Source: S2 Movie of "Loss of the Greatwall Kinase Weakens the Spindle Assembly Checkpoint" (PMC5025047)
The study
The authors use conditional knockout mice, and mouse embryonic fibroblasts (MEFs) made from them, to ask what the Greatwall kinase (Mastl) does in cell division. Mastl indirectly inhibits the phosphatase PP2A/B55, which removes phosphates added by the mitotic kinase Cdk1.

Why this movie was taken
It is part of the basic description of division in knockout cells. Immortalized MEFs had Mastl deleted by 4-hydroxytamoxifen-induced Cre during serum starvation, then were released into full medium to enter the cell cycle together. The text links the movie to cells stably expressing histone H2B-YFP, which marks chromosomes (shown in grey); no drug blocking mitosis is mentioned for it. Single panel, wide-field fluorescence, 20x objective. Interval is unsure: the figure legends say 5 min, the methods 10 min. The start time of this movie is not stated, and no clock or scale bar is visible in the frames supplied. About half of the file's frames are duplicates.

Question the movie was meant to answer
Do cells without Mastl go through mitosis, and if so, how do their chromosomes and nuclei look during and after it?

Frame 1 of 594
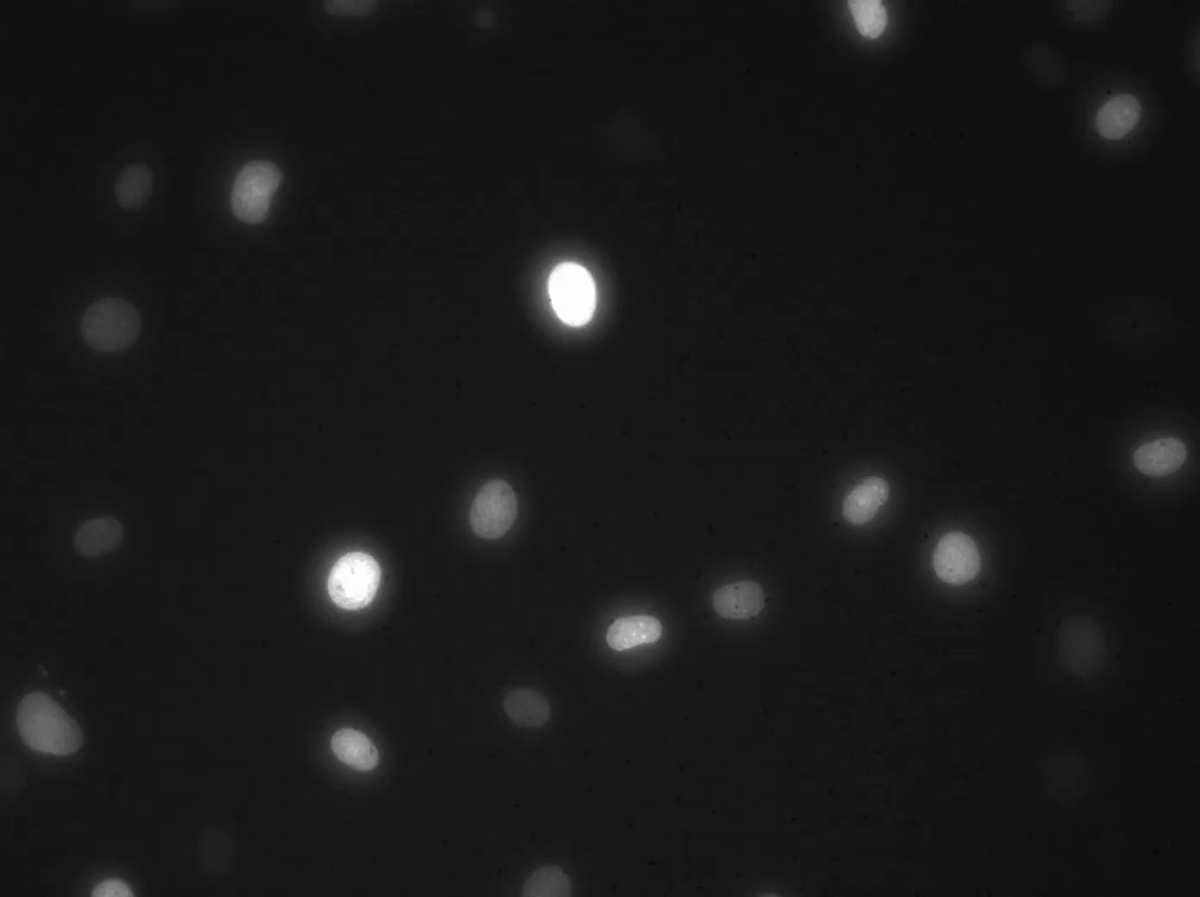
These mouse fibroblasts have lost Mastl and been released from serum starvation, so they should be moving together from quiescence through G1 and S phase toward their first mitosis without the kinase. Normally, Cdk1-cyclin B drives mitotic entry by phosphorylating many proteins, while Mastl phosphorylates the small proteins ENSA and Arpp19, which then bind and inhibit PP2A/B55. That keeps the phosphatase from undoing Cdk1's work until cyclin B is destroyed and exit begins. Without Mastl, PP2A/B55 should stay active against Cdk1, so the cells might fail to enter, or enter with under-phosphorylated substrates and then condense, segregate or rebuild nuclei badly.

For now every clearly resolved cell is in interphase: H2B-YFP fills smooth, oval or slightly indented nuclei, with no condensed chromosomes, metaphase plates or separating sets. One nucleus shows bright foci, probably the clustered pericentromeric heterochromatin (chromocenters) typical of mouse cells. The nuclei are mostly single and intact, but a large angular nucleus at one edge already has small H2B-YFP-positive bodies beside its tip, so not every later satellite body need come from a division filmed here. Their widely different brightness probably reflects how much H2B-YFP each cell expresses rather than cell-cycle stage, and a single frame cannot separate G0, G1, S and G2.

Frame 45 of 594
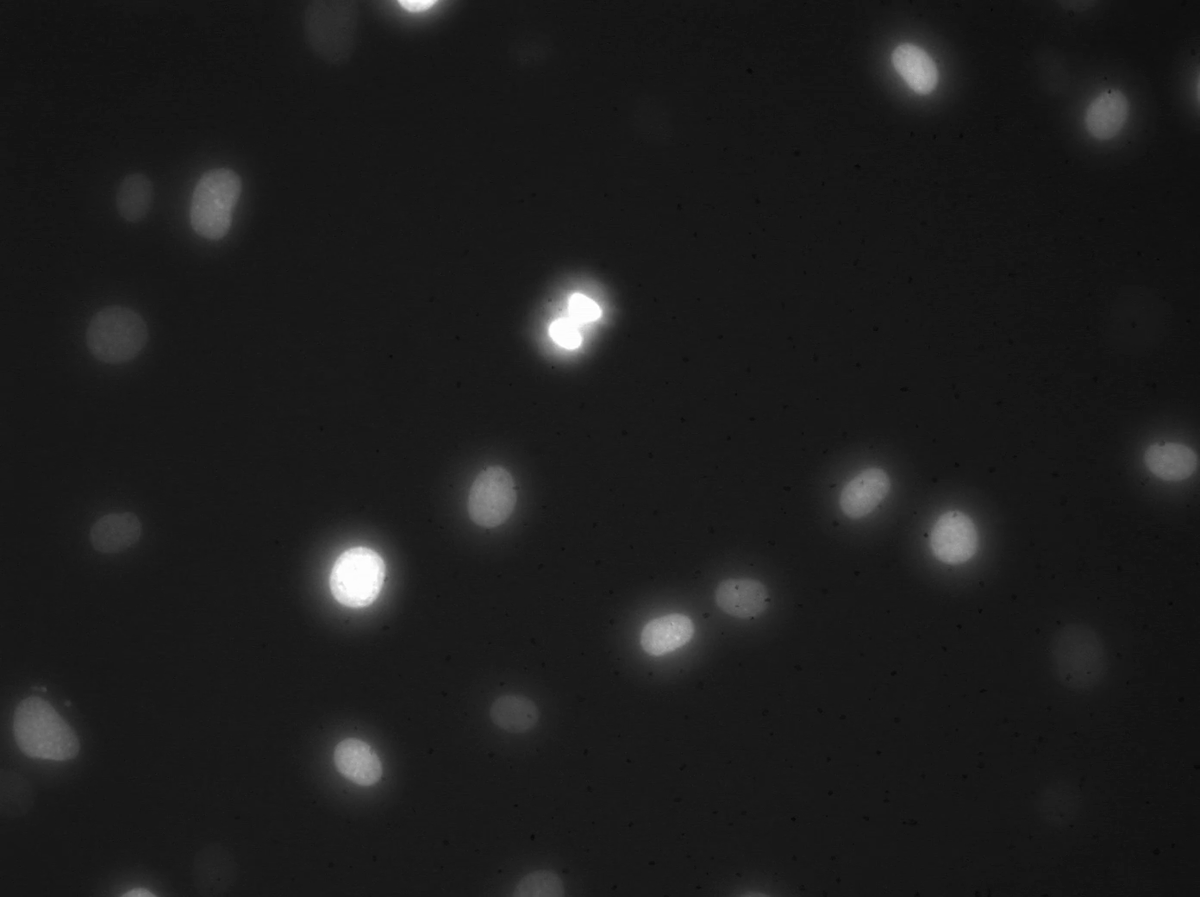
The most strongly expressing cell has entered mitosis and begun dividing its chromatin, so in this cell losing Mastl did not prevent entry or sister separation. Its smooth oval nucleus first becomes a compact, jagged mass, as expected when chromosomes condense and the envelope breaks down. The chromosomes then gather into a broad, plate-like bar, and finally form two masses separated across the bar's long axis, consistent with anaphase or telophase. Cdk1 therefore probably outpaced PP2A/B55 enough to drive entry, and separase probably cut cohesin.

The two masses still seem to touch and lie only about half a nuclear length apart. That could mean lagging or bridged chromatin, or early separation, but signal saturation could also hide a gap. The other nuclei remain in interphase, so entry is not tightly synchronous here.

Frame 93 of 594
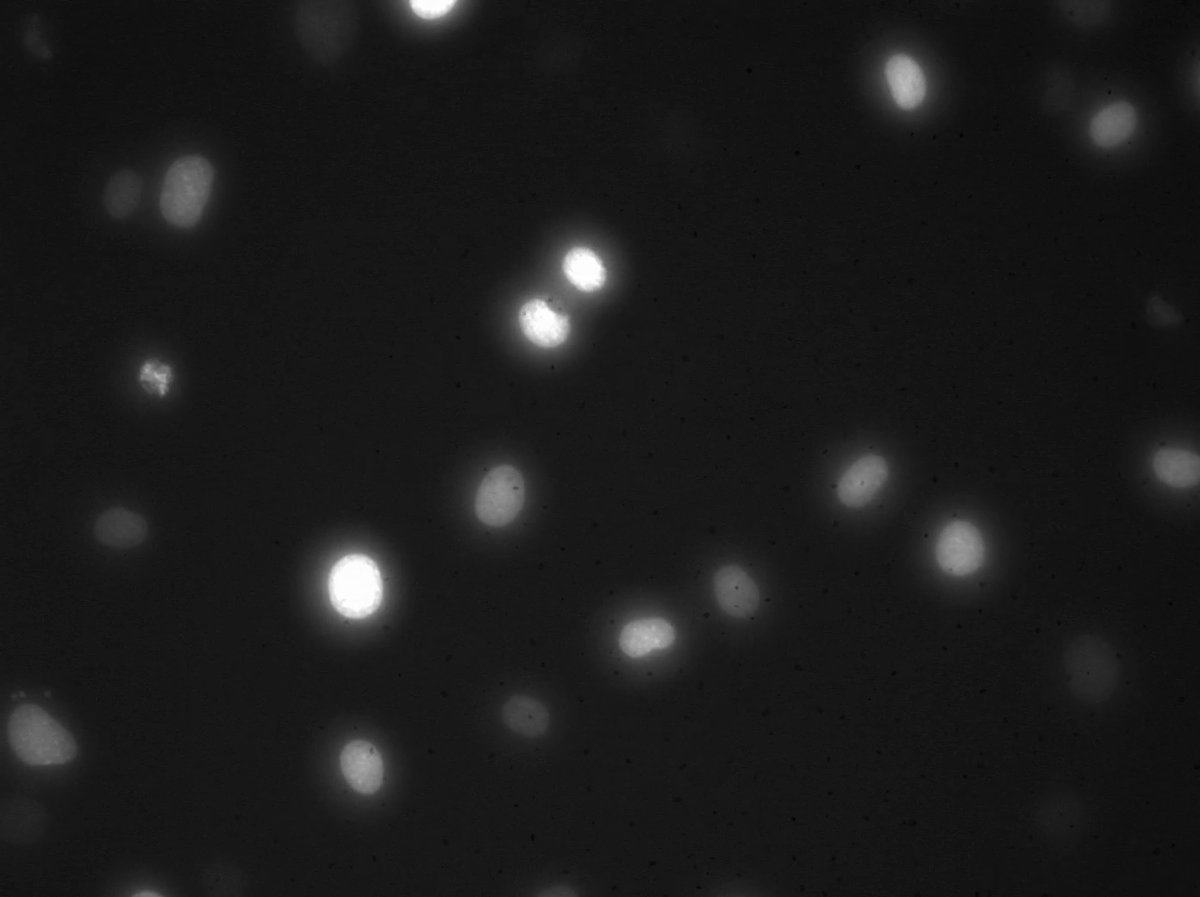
The first dividing cell has left mitosis, and its chromatin has formed two daughter nuclei. Its two compact masses move clearly apart, then swell and round up into nuclei with internal texture, as expected when Cdk1 activity falls, chromosomes decondense and envelopes re-form. The earlier contact was therefore mostly early separation, but faint H2B-YFP-positive wisps remain between the sisters as they part. These are probably lagging or bridging chromatin. The lower daughter later develops a notch facing its sister, perhaps from such a tether or from uneven nuclear reassembly, although normal cytoskeletal indentation could also cause it. Cytokinesis cannot be judged from a chromatin marker.

Three weakly labelled cells have also reached mitosis, so entry without Mastl is not limited to the strongest expresser. A very faint nucleus at the right edge collapses into condensed chromatin first and is now drawing into a bar. A second cell fully in view then turns from a large smooth nucleus into a small, ragged cluster, resembling prometaphase. In the upper left corner, a third drifts into view already jagged and condensed, tightens, then dims as one elongated body with no two sister sets resolved; it may be leaving mitosis without clean separation, though it is partly cut off by the edge.

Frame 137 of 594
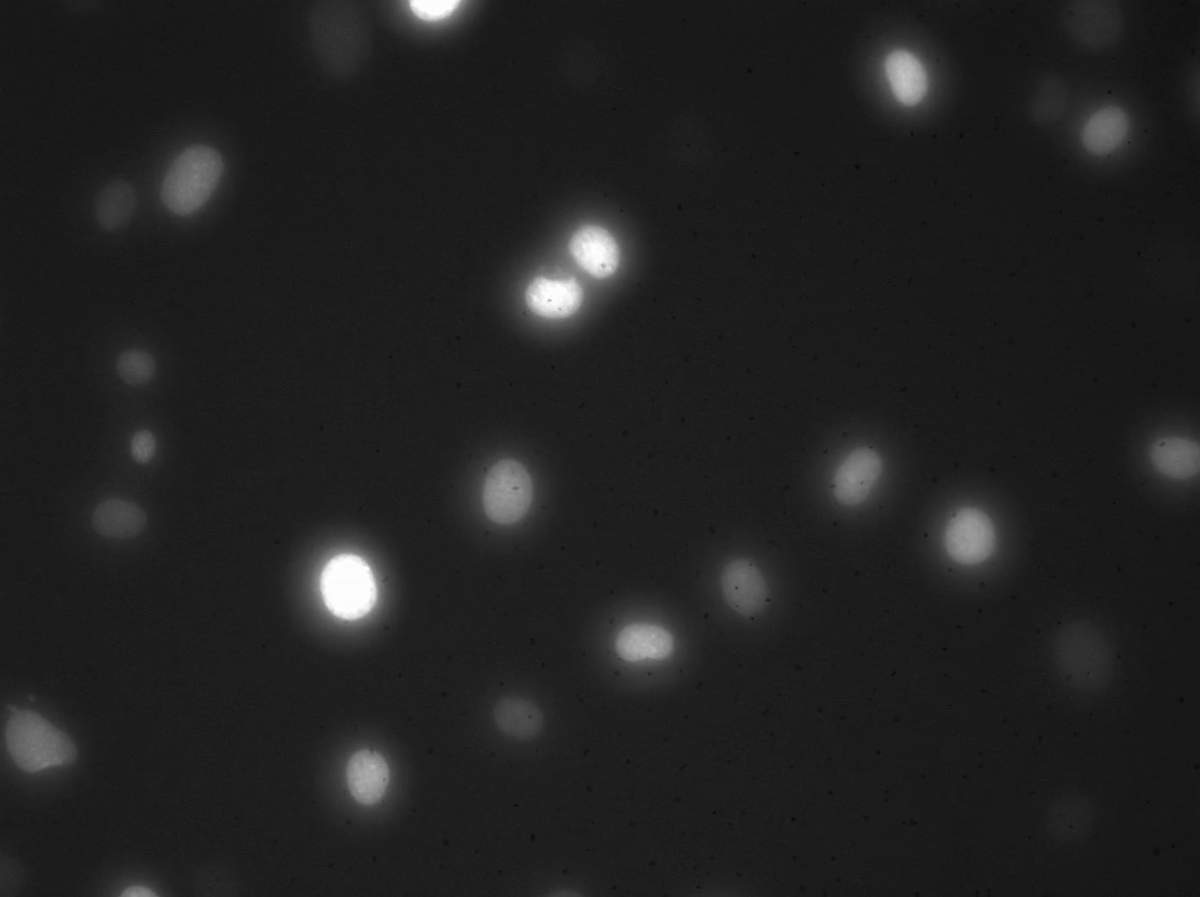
The second cell fully in view completes chromosome separation, so a weakly expressing cell without Mastl can also pass through mitosis rather than arresting. Its ragged prometaphase cluster becomes a short bar, probably a metaphase plate, then splits across its long axis into two compact masses, only about 13 frames after it condensed. Separase has presumably cut cohesin, with exit following as Cdk1 activity falls.

Its two daughters rebuild their nuclei unequally. The upper sister is already broad and dim while the lower is still a compact rod, and the lower stays smaller and brighter at the end. That could reflect slower decondensation and nuclear expansion, or unequal chromosome shares; a difference in cell spreading or focus could contribute. No bridge is resolvable at this magnification.

The faint cell at the right edge fares differently: its bar spreads and dims into one broad chromatin body, with no two sister sets resolved. That would fit decondensation before segregation, but the cell is dim and soon partly out of view, so sisters lying over one another cannot be excluded. The first pair's nuclei keep growing, as expected in G1, but the lower one retains its sister-facing notch, so the defect outlasts early reassembly.

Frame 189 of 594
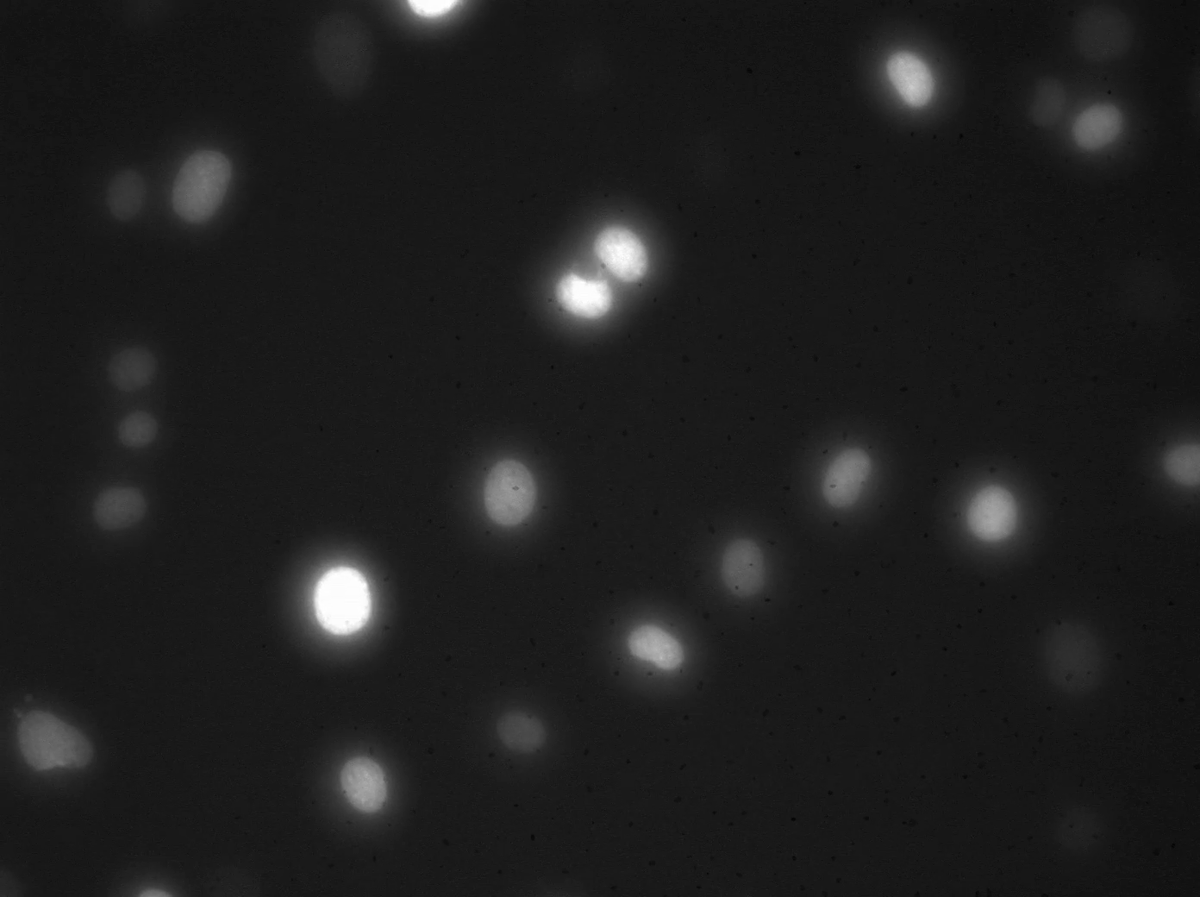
No further cell enters mitosis in this interval; the cells that have already divided are rebuilding their nuclei in what is presumably G1. In the second pair, the lagging lower daughter gradually catches up: its compact nucleus becomes rounder, larger and dimmer, as expected when chromatin decondenses and nuclear import expands the envelope. It remains somewhat smaller than its sister, which also enlarges. This favours delayed reassembly as the main cause of their earlier difference, though a modestly unequal chromosome share is still possible.

The first pair's lower nucleus keeps its sister-facing notch, now a clear concavity, while its sister is smoothly oval. The two nuclei shift together and stay close, which would fit a lingering chromatin tether, incomplete cytokinesis or simply neighbouring daughters; no continuous bridge is resolved.

Near the edge of the field, a large, angular interphase nucleus has small H2B-YFP-positive bodies beside its tip, possibly micronuclei or nuclear blebs. Its previous division was not seen, so they cannot be tied to Mastl loss.

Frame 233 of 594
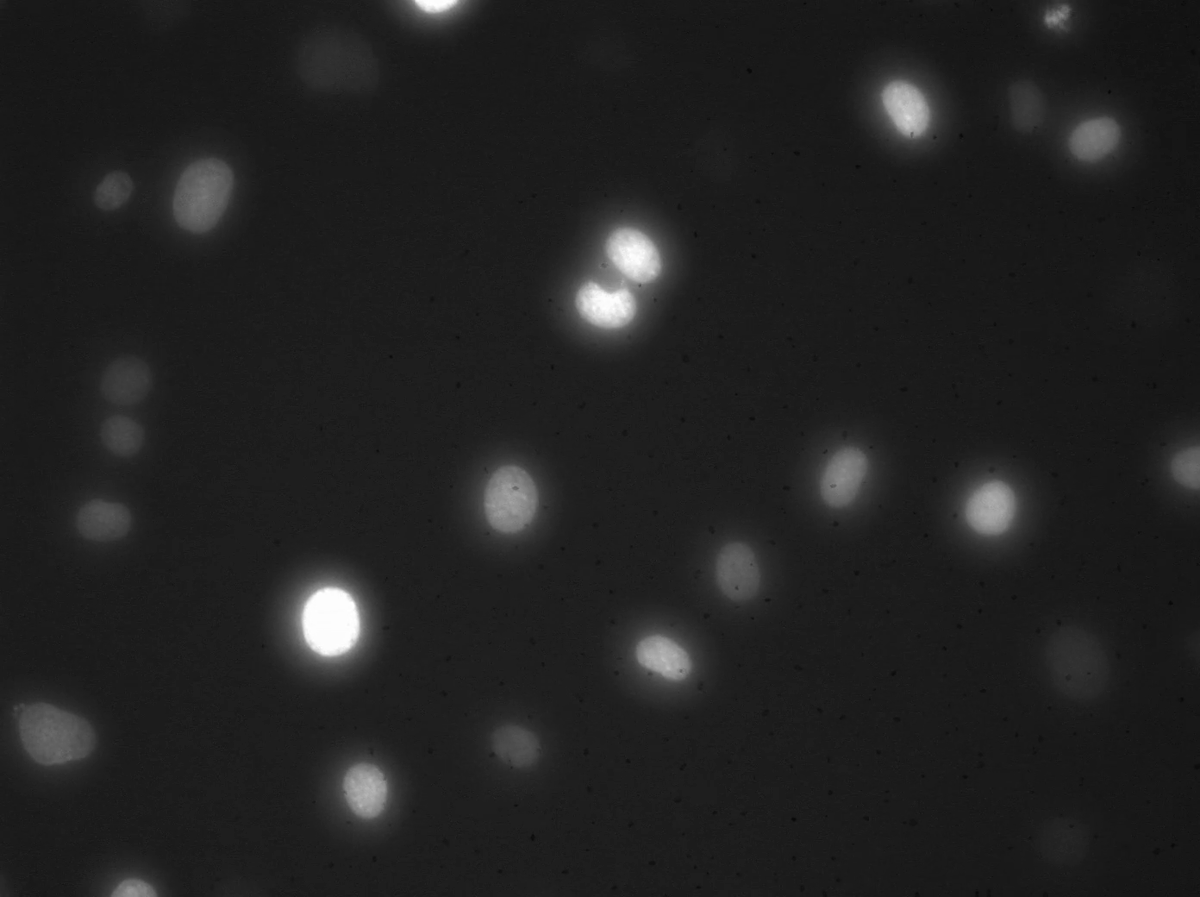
Another cell without Mastl has now entered mitosis, so entry continues well after the earlier divisions rather than in one synchronous wave. Its dim oval nucleus, near the upper edge of the field, first shrinks and brightens, then becomes a small, jagged cluster of clumps. This fits chromosome condensation and envelope breakdown, driven by Cdk1 despite presumably active PP2A/B55. The cluster resembles prometaphase with no plate yet, so alignment and segregation remain untested in this cell.

Across the field, a small, weakly labelled nucleus also becomes more compact and brighter late in the interval. It may be starting prophase, but cell rounding or a focus change could look similar.

In the second pair, the smaller daughter keeps expanding toward its sister's size, further supporting delayed nuclear reassembly. The first pair's lower nucleus grows yet keeps a deep sister-facing notch, making it kidney-shaped. That defect is therefore not simply resolved by nuclear growth; a persistent tether or a stable cytoskeletal indentation could maintain it.

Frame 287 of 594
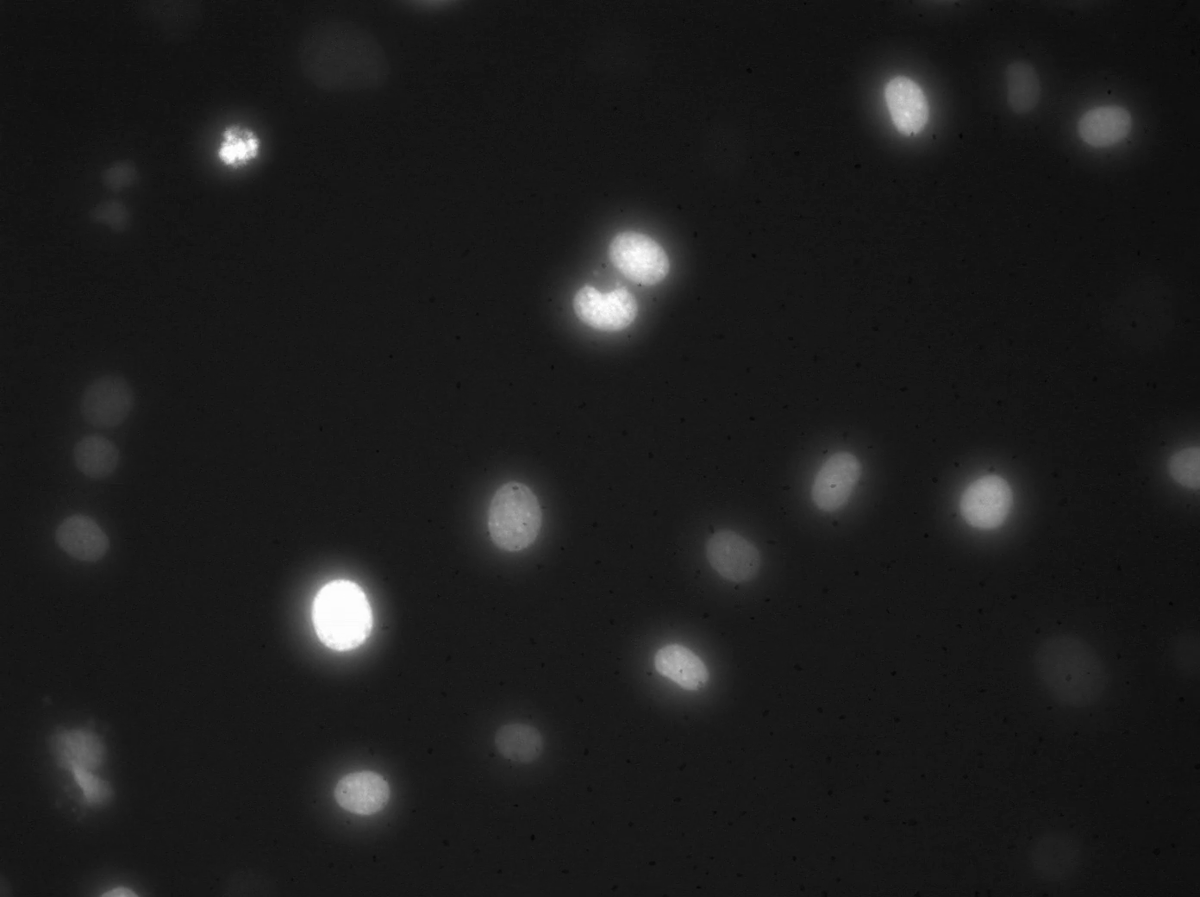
Chromosome segregation now fails visibly in one cell without Mastl. The large angular nucleus near the edge condenses into clumps and gathers them into a compact, plate-like bar, so alignment largely works. Its chromatin then separates into two masses that never come fully apart: a broad, wedge-shaped bridge still joins them as they dim and spread, so decondensation has apparently begun before the sisters are cleared. PP2A/B55, left uninhibited, may be reversing Cdk1 phosphorylation too early, although unresolved sister DNA or pre-existing damage could also cause bridging. Small H2B-YFP-positive bodies lie beyond both outer ends of the masses. This nucleus already had some at one tip, but others may be chromosomes left near the poles.

The small, weakly labelled nucleus was indeed in prophase: it forms clumps, then a short bar, then two sets joined at first by a strand of chromatin that thins and fades as they swell. Its daughter nuclei are small, irregular and very close, the lower one lobed, suggesting bridging followed by uneven reassembly.

The upper-edge cell's cluster draws into an elongated, curved mass that loosens as it leaves view, so it may already be exiting. A large neighbour of the small pair has just reached a prometaphase-like state. The first pair's notch persists.

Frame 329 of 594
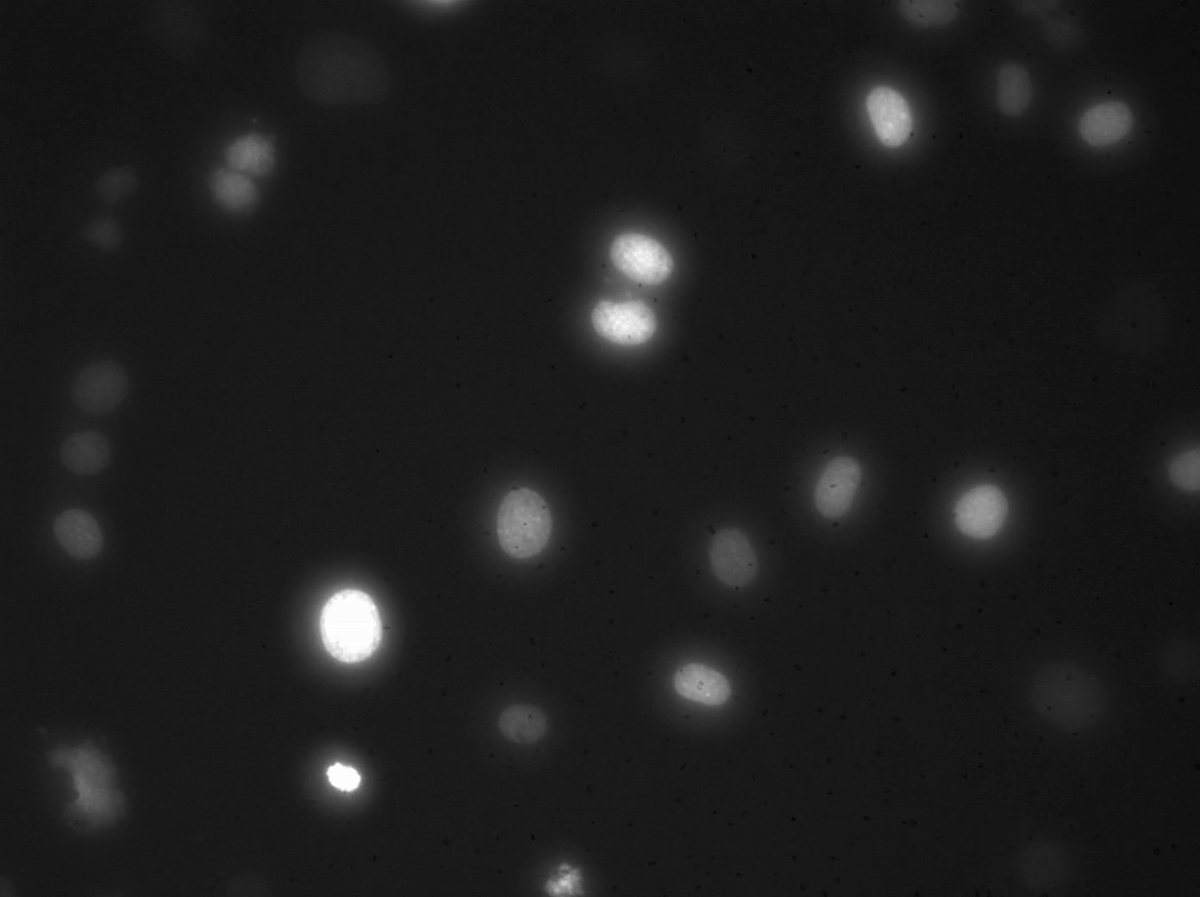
The large neighbour of the small pair completes chromosome segregation, but its daughters barely move apart. Its prometaphase clumps align into a short bar, split into two masses still joined in early anaphase, then swell and dim into abutting nuclei. A tiny H2B-YFP-positive body beyond the upper one may be a lagging chromosome fragment or micronucleus. Decondensation before wide separation would fit early dephosphorylation by uninhibited PP2A/B55, though failed cytokinesis could also keep the sisters close.

In the bridged cell, segregation is not rescued: the two masses spread into one continuous, ragged, C-shaped chromatin body, probably a misshapen single nucleus. Near the upper edge, dim rounded chromatin drifts back where the earlier mitotic cell left view. It is probably that cell rebuilding nuclei, so it too has left mitosis, but its segregation was not seen.

Two more cells show mitotic chromatin. Below the brightest nucleus, one condenses abruptly from a smooth oval into a compact mass; at the lower edge, another stays clumpy for most of the interval, perhaps in prolonged prophase or prometaphase.

The first pair's notch becomes much shallower as the sisters shift, so it is less fixed than I suggested and may reflect relaxing mechanical strain.

